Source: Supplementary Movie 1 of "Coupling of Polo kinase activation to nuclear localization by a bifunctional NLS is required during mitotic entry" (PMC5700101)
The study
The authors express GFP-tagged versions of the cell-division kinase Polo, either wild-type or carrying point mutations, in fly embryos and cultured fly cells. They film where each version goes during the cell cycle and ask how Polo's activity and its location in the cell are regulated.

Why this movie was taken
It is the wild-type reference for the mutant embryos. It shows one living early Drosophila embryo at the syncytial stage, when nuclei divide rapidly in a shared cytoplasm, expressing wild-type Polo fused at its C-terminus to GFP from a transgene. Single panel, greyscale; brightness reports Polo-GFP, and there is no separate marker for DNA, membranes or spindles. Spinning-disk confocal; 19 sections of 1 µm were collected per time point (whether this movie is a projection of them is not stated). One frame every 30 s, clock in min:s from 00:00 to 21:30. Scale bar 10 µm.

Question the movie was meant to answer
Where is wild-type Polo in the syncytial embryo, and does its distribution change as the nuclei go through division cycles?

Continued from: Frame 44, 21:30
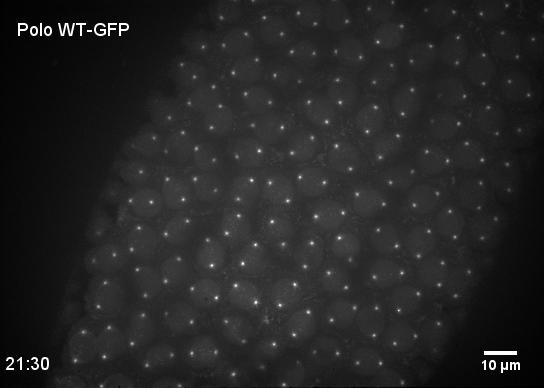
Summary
This syncytial embryo cycles its nuclei almost synchronously, probably driven by rising and falling Cdk1 activity, and Polo moves with each phase. A slight lag runs along the embryo's long axis, so docking starts earlier toward one end. The movie opens in late interphase or prophase, with Polo inside nuclei and on separated centrosomes. Nuclei swell and their Polo dims, then it docks on probable kinetochores and the nuclear rim (01:30-02:00). Chromosomes congress by 03:30 and separate around 04:00-04:30, when kinetochores lose Polo and spindles elongate. Polo marks the midzone at 05:00, and daughter nuclei concentrate it again by 06:00. Centrosome pairs then separate to set the next spindle axis.

The second mitosis repeats this order: docking at 10:00-11:00, alignment by 13:00, anaphase at 13:30-14:00 and reformed nuclei by 15:00. Only the bright cytoplasmic puncta of 02:00-02:30 fail to return in strength. Nuclear number about doubles each time. The third entry is slower: at 21:30 nuclear Polo is dim and only tentative spots appear. Docking probably follows phosphorylated sites, whereas nuclear concentration needs a closed envelope and import. In the study's companion embryo carrying Polo with a mutated nuclear localisation signal, interphase nuclei stay darker than the cytoplasm.

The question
Wild-type Polo changes location in a reproducible order. It is nuclear and centrosomal in interphase (00:00, 07:30), at probable kinetochores and the nuclear rim in early mitosis (02:00, 11:00), faintly on spindles at metaphase (03:30, 13:00), at the midzone in late anaphase (05:00, 14:00), and nuclear again after telophase, while midzone remnants linger (06:00, 15:30). Centrosomes keep Polo throughout and brighten by about a fifth to a third before mitotic entry. The movie answers the question clearly for this embryo, because two mitoses match. Kinetochore, envelope and midzone identities rest on shape and position, since no second marker is present. It cannot show Polo's activity. Nuclear growth can account for most of the nuclear dimming, but some leakage or reduced import cannot be excluded.

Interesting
1. Cycle lengthening falls in interphase. First spots and rim to reformed nuclei takes about 4.5 min in both mitoses (01:30-06:00, 10:30-15:00), but the interphase after the second is at least 2 min longer. S phase may be slowing Cdk1 activation. Confidence is fairly high for timing, low for cause. Test: PCNA and Cdk1 sensors, with and without Chk1.

2. Spindles shorten as nuclei crowd. Final pole separation falls from about 18 to 16 µm, and new nuclei from about 5 to 4.4 µm, while nuclear spacing falls from 20 to 14 to 10.5 µm. Neighbouring asters or limited components could set spindle size. Confidence is moderate, since tilt and focus matter. Test: 3D tracking in embryos with altered nuclear density.

3. Polo builds a midzone with a bright core and a wide row of parallel streaks, without cytokinesis. In both telophases the core brightens while streaks reach 8-10 µm across (05:30-06:00, 14:30-15:00); the core then dims and the row fades in place. The outer streaks may be overlaps between asters that help keep nuclei apart. The pattern is clear, its function speculative. In cultured fly cells Feo (fly PRC1) is needed to bring Polo to the midzone (PMC1894651). Test: image tubulin and Feo, then deplete Feo or inhibit Polo at anaphase and measure spacing.

